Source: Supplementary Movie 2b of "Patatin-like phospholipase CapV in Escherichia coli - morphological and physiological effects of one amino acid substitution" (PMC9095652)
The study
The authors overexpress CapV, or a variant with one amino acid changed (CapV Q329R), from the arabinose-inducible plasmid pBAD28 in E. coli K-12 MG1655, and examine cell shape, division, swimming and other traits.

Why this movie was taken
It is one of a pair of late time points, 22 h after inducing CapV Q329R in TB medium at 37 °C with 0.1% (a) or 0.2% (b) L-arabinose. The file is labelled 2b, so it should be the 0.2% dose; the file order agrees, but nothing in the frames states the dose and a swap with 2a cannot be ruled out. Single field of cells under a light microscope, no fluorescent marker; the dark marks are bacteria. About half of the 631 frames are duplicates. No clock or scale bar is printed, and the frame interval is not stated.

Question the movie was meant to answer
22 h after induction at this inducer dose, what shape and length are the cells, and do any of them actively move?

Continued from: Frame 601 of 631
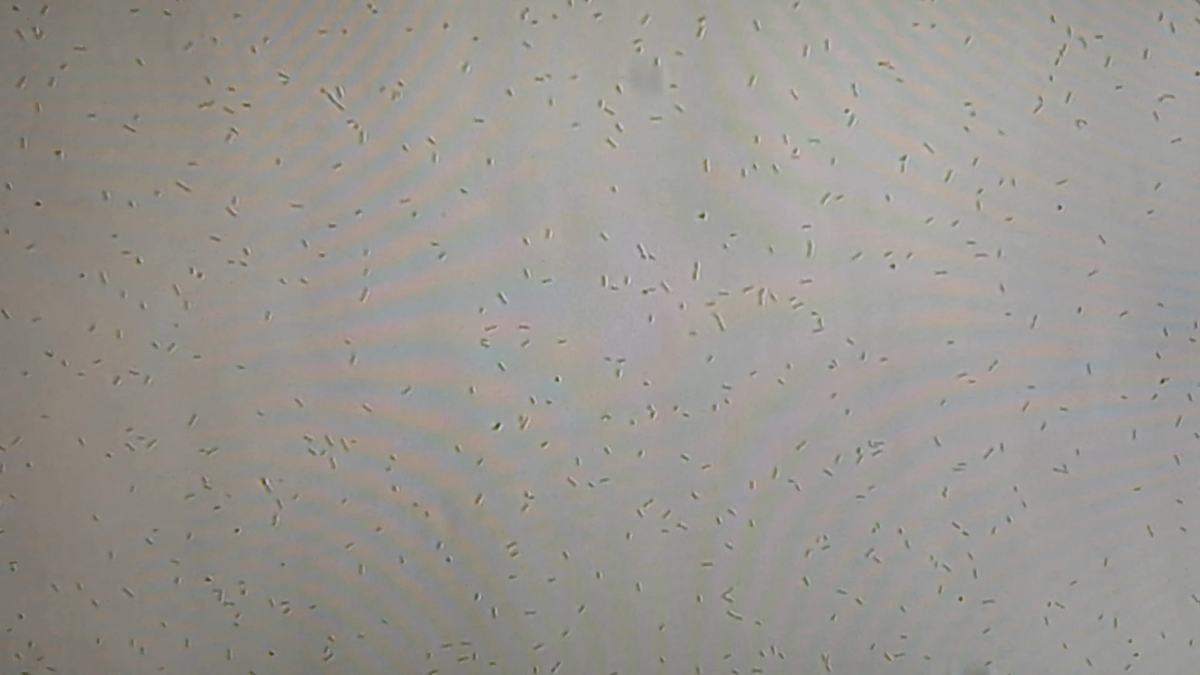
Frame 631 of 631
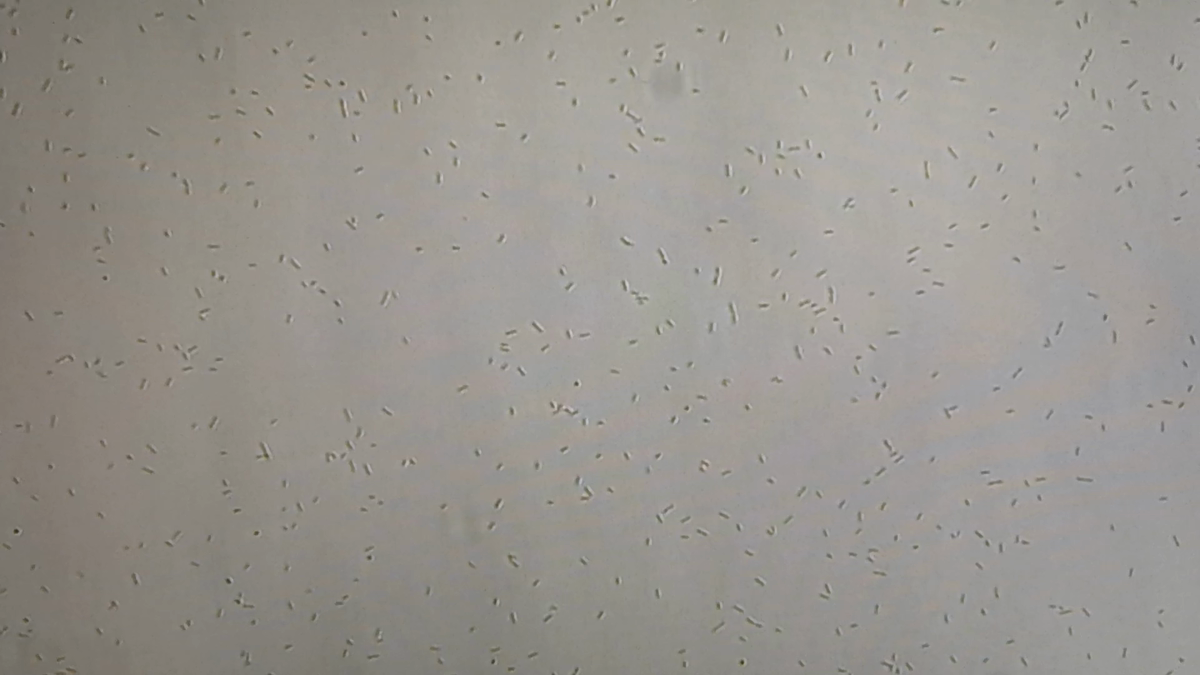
The cells end the movie still swimming and mixing, with loose rods leaving or joining attached ones. Above the long upright rod, a dark dot opens into two rods: one stays near the original spot, while the other turns and moves away steadily, by more than a body length relative to its attached neighbours. Two overlapping cells explain this well, so I leaned too heavily on upright or tipping cells to explain dark dots; some are overlaps. The departure fits swimming after brief contact.

Left of the upright rod, short cells gather beside one that stays put, and others draw into a cluster below the fixed dot-like cell. The double-length cell, now back beside the upright rod, swings nearly parallel to it and creeps closer, probably loosely attached again.

At 22 h, then, the population is overwhelmingly short rods without filaments, and nearly half of the cells I can follow are swimming while most of the others stay attached. I saw no clear division and no lengthening of attached cells. At ordinary *E. coli* swimming speeds the whole movie probably lasts well under two minutes, too short to show either, so these frames cannot tell whether septation continues or finished before growth stopped.

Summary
*E. coli* divides when FtsZ directs a septum across an elongating rod, and swims when motors, powered by proton flow, turn its flagella. Filaments or immobility would mean that one of these processes was disturbed. At 22 h, frame 1 shows several hundred short, separate rods, and the population stays that way through frame 631. Times are frame numbers because the interval is unknown.

From the start, the cells fall into two groups. Nearly half of those that can be followed swim steadily along their own axes, about one body length every eight frames, in all directions. A similar share stays attached and keeps its spacing. This split holds to the end, with no important shared current. A double-length cell shows both states: it swims in from the right (1–153), sticks and pivots (about 155–270), creeps and slides (271–311), swims to and past the long upright rod (335–430), pauses and pivots (430–480), then turns back to end beside that rod (631), never dividing. Throughout, meetings between cells make "long cells", V shapes and arches that later open. I saw no clear division.

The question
The movie answers the shape question clearly for this field: the cells are overwhelmingly short rods, a few are two to three typical lengths, and none is a long filament (frames 1, 189, 381, 631). Without a scale bar, absolute length is unknown.

It also answers motility: yes, about 45% of followed cells actively move, in every part of the movie. Their travel is steady, lies along the cell axis (typically within about 10°), has no common direction, and close neighbours often go opposite ways, which neither Brownian motion nor a current explains. Abrupt turns are rare. Flagella are inferred, not seen, and speed in micrometres per second cannot be given.

The movie itself cannot show whether these cells were filamentous earlier or whether CapV Q329R is still present. In the companion Movie 1f, 6 h after induction at 0.1% arabinose, CapV Q329R cells are long filaments; in Movie 2a, the 22 h companion labelled 0.1%, they are again short and motile. The 0.2% dose rests on the file label.

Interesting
1. Short, swimming cells at 22 h, against filaments at 6 h in the companion movie, suggest that the block faded or was outgrown. *E. coli* with an intact *araBAD* operon metabolises arabinose (PMC7852362), so expression may have fallen; plasmid loss, suppressor mutations or stationary-phase shortening are alternatives. The short shape is certain, the cause is a guess. Measure CapV protein, arabinose and plasmid retention over time, then re-induce washed cells.

2. The double-length cell stops, pivots, resumes and reverses its course without separating, and may be an unseparated pair that swims with intermittent surface attachment. I am fairly sure that it swims and of the intermittent contact, but unsure of its adhesin. Membrane and FtsZ labels would reveal a septum; *fliC* and *fimA* mutants would test flagella and type 1 fimbriae.

3. Dark dots seem mixed: the spot that opens near frame 631 is probably two overlapping rods, while lasting dots, some of which travel steadily, may be very short or upright cells. Confidence is low for any single dot. Three-dimensional membrane and DNA imaging could separate these and reveal DNA-free minicells, which would suggest misplaced division.

